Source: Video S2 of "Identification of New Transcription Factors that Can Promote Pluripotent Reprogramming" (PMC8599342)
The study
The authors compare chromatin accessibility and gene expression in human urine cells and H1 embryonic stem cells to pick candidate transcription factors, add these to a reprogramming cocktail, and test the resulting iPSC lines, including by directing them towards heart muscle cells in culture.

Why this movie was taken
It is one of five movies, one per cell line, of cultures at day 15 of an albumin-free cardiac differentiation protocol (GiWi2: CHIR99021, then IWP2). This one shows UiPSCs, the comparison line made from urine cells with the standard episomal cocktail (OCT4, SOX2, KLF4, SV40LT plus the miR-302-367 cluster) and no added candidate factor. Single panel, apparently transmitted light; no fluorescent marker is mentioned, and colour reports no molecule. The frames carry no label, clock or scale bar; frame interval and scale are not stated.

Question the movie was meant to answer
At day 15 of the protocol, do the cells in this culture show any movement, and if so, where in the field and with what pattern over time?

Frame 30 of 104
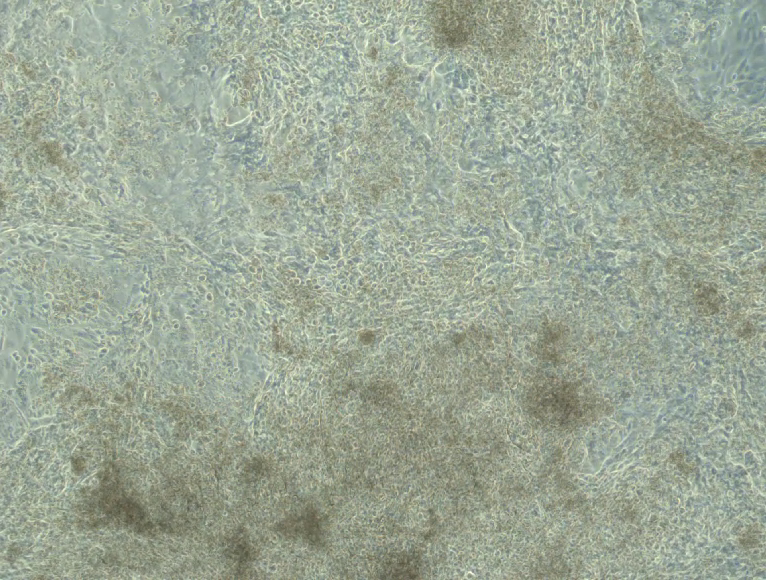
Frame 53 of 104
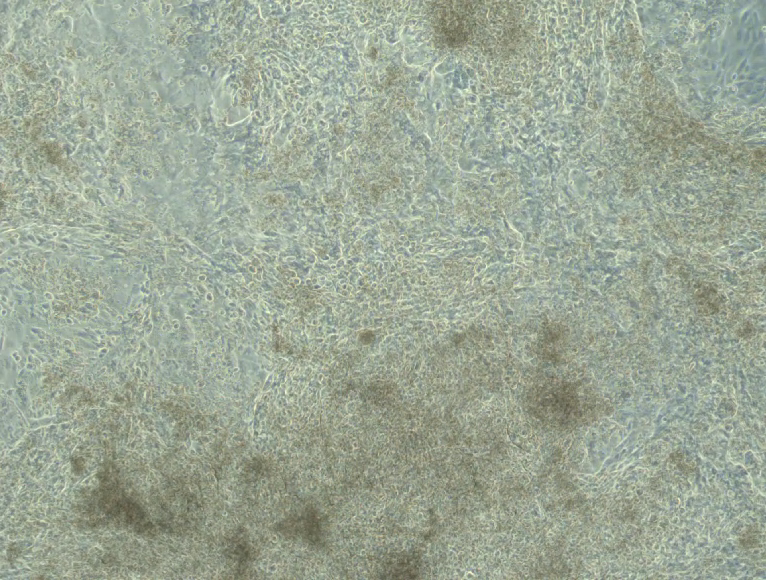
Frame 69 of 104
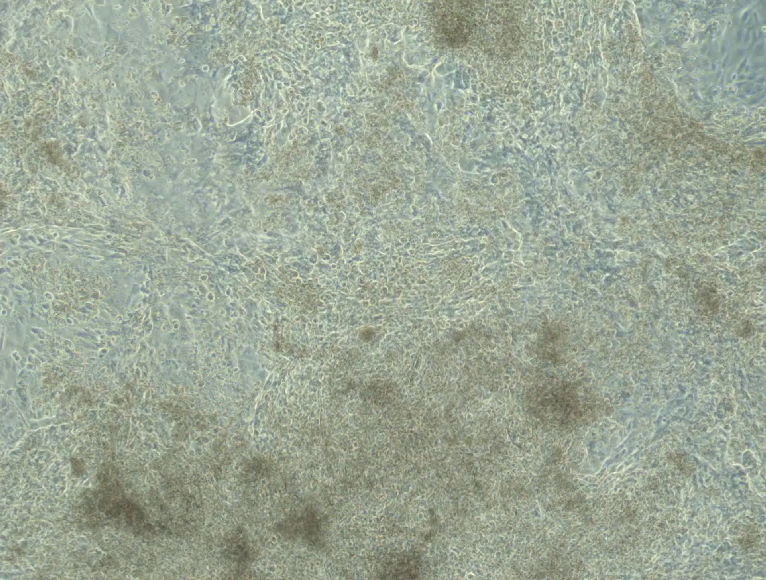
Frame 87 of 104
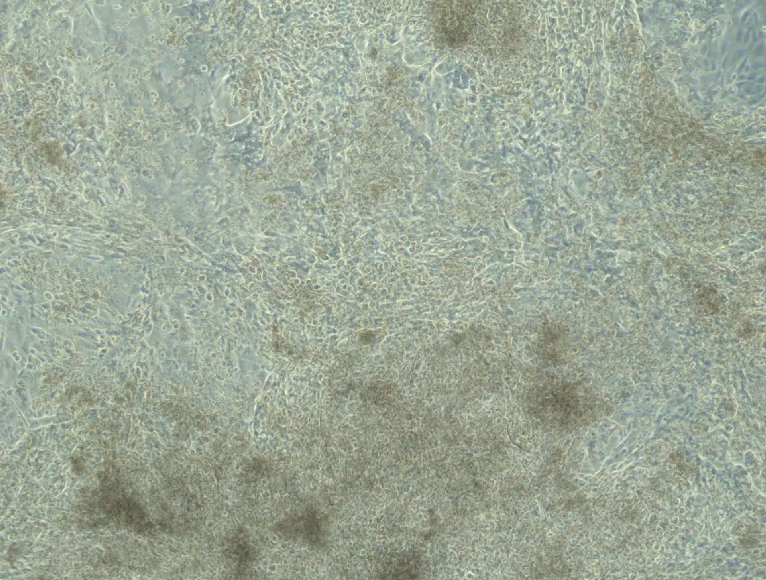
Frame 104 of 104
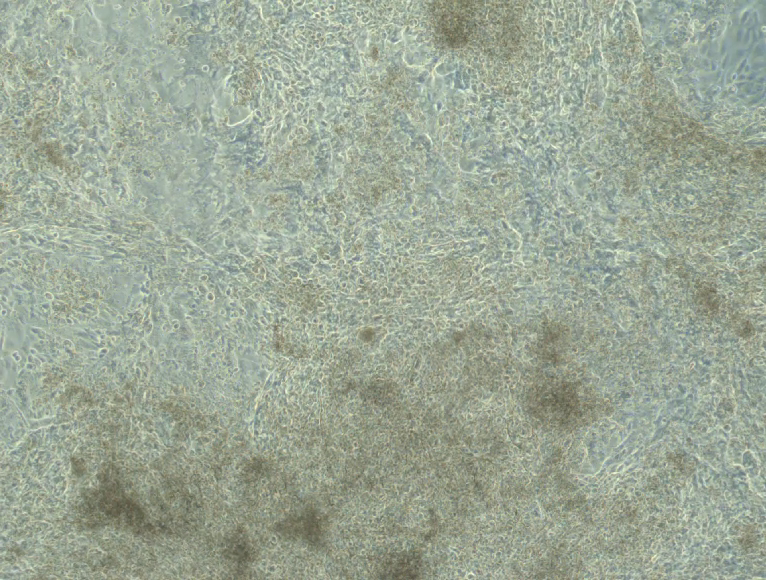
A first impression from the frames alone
One outlying region intermittently drops a beat while the central tissue keeps its rhythm. Seen in frames, tracked in the notes: this tissue stays near one extreme at about frames 37-46 and again at 93-102, while the aligned band and aggregate make normal swings. It follows the beats in between. Known: weakly coupled heart muscle, or muscle that is still refractory, can fail to follow every impulse. Inference: cells in the pale thin area form a marginal electrical link, so excitation sometimes fails to cross. The background predicts nothing about regional failure. The same place failing twice argues against a recording fault.

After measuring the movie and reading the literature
Heart-cell patch lags progressively, then skips a beat
In one movie of stem-cell-derived heart muscle, a patch at the upper left edge failed to contract after 2 of 8 central beats that could be scored, and its lag behind the centre rose in 4 of 4 measurable steps, a pattern resembling what heart doctors call Wenckebach block.

The decisive tests, voltage or calcium imaging and pacing, cannot be run on this file. What follows is contraction timing; its cause is untested.

The first reader said that one outlying region skips a beat while the centre keeps time. That is confirmed, and the skip is preceded by a growing lag.

Most of the field follows a steady rhythm. The centre contracts nine times, every 11.0-11.9 frames; a patch at the upper left edge contracts seven times. Of eight centre beats that can be scored, two are not followed by the patch; the ninth falls too near the movie's end. In both pauses the patch lies relaxed, moving at most 0.21 px against about 1.6 px in a beat, while central strain is full size. A map of tiles that stop in both pauses picks out this patch (357 tiles, 8 elsewhere); five of six comparison windows pick out none and one picks out 34. A recorder or codec fault is unlikely, because other tissue moves and the patch is still at rest after the refresh near frame 101.

The patch's delay after the centre is 8.1 and 9.2 frames, then a miss; next 3.7, 7.7, 8.3 and 9.0, then a miss. It rises in four of four steps, with four reference regions and three thresholds. Delay is short after the long rest, and the captured pause is shorter than two cycles. This is the form of Wenckebach grouped beating, but only one cycle is complete.

Several measurements count against a simple story. Delay is not strictly ordered by recovery time, and one beat conducted at 2.8 frames of recovery while another failed at 2.9. Delay from the lower-left patch rises as well, and that patch's intervals swing from 7.7 to 13.6 frames, so the centre is not proven to be the source. The strip between patch and band shortens during the first pause, so the site of failure is not located and the pale zone is not shown to be a weak link. I give conduction block about 55% and a slower pacemaker slipping a cycle about 30%.

None of four other movies shows a skipping region, but only S1 and S5 are long enough in beats to test. The paper reports only that most cells contracted, and Fig. 4 plots no rhythm. Wenckebach periodicity is over a century old; the nearest paper opened reports loss of regional synchrony in iPSC clusters. What is left as new is one lag-then-skip sequence in one culture: a new case of a known kind.

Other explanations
1) UL is its own slower pacemaker, pulled by the centre and slipping a cycle (about 30%). For: it predicts similar lag-then-slip timing; the delays are nearly a full cycle. Against: UL rests flat for the cycle and delay is short after long rest. A free-running fixed-period clock is excluded (intervals 11.5-17.7, timing SD at most 0.18). Pacing would decide; not done.
2) UL is driven by, or drives, the lower-left patch or off-screen tissue (about 30%, compatible with the block or the slip reading). For: delay from the lower left also rises, and lower-left (x 40-90) onsets follow UL by 2.0-3.4 frames in 5 of 7 UL beats. Against: a nearly still zone at y about 260-380 separates them, and the lower left contracts in both UL pauses.
3) Mechanical only: UL excited but not shortening, or partly dragged by neighbours (about 8%). For: no electrical record; the neighbouring strip shortens in the first pause. Against: following beats are full size and the delay ramp is not explained by force.
4) Random failures with fixed delay (about 3%). Against: 4 of 4 steps rise.
5) Codec skipping, recorder stutter, drift or focus (about 1%). Against: the rest of the field moves normally and the rest position survives the refresh.

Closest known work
Nearest paper opened: PMC4710702 (passages): regional calcium synchrony in human iPSC heart-cell clusters falls with on-plate culture. Same: regions of one culture lose step. Left as new here: an ordered lag-then-skip sequence in one patch, seen by motion alone.
Also opened in part:
- PMC5644204: rat monolayers with a depolarised, slowly conducting human progenitor patch become arrhythmic; 'Wenckebach' returned no passage.
- PMC5339708: slow conduction in human stem-cell monolayers (about 35 mm/s at day 18), rising later; no intermittent block in the passages read.
- PMC6162288: beat-to-beat conduction time under drugs; no spontaneous grouped block in the passages read.
- PMC8346174: arrhythmic firing in LMNA-mutant cells; not regional.
Seen as search openings only:
- PMC11604727: Luciani-Wenckebach grouped beating, first shown in isolated frog heart.
- PMC12905712: sinoatrial Wenckebach with shortening intervals, then a pause.
The pattern itself is therefore old. Nine searches ran, a tenth was refused, and only open titles and abstracts were covered.

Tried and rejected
- Whole-frame freeze or recorder stutter: rejected.
- Compression skip: rejected, position unchanged after the refresh.
- Drift or dragging: tested with local strain; UL itself does not strain in the pauses, but the strip beside it does.
- Fixed-period independent clock: rejected.
- The 'band' box (x 200-280): noisy reference, intervals 8.7-13.8; the centre was used.
- Lower left as a second dropping region: rejected, 9 onsets.
- My earlier wording that the pale strip strains little and that passive pull is small: withdrawn.
- First S3 run contaminated by the Windows desktop; trimmed.

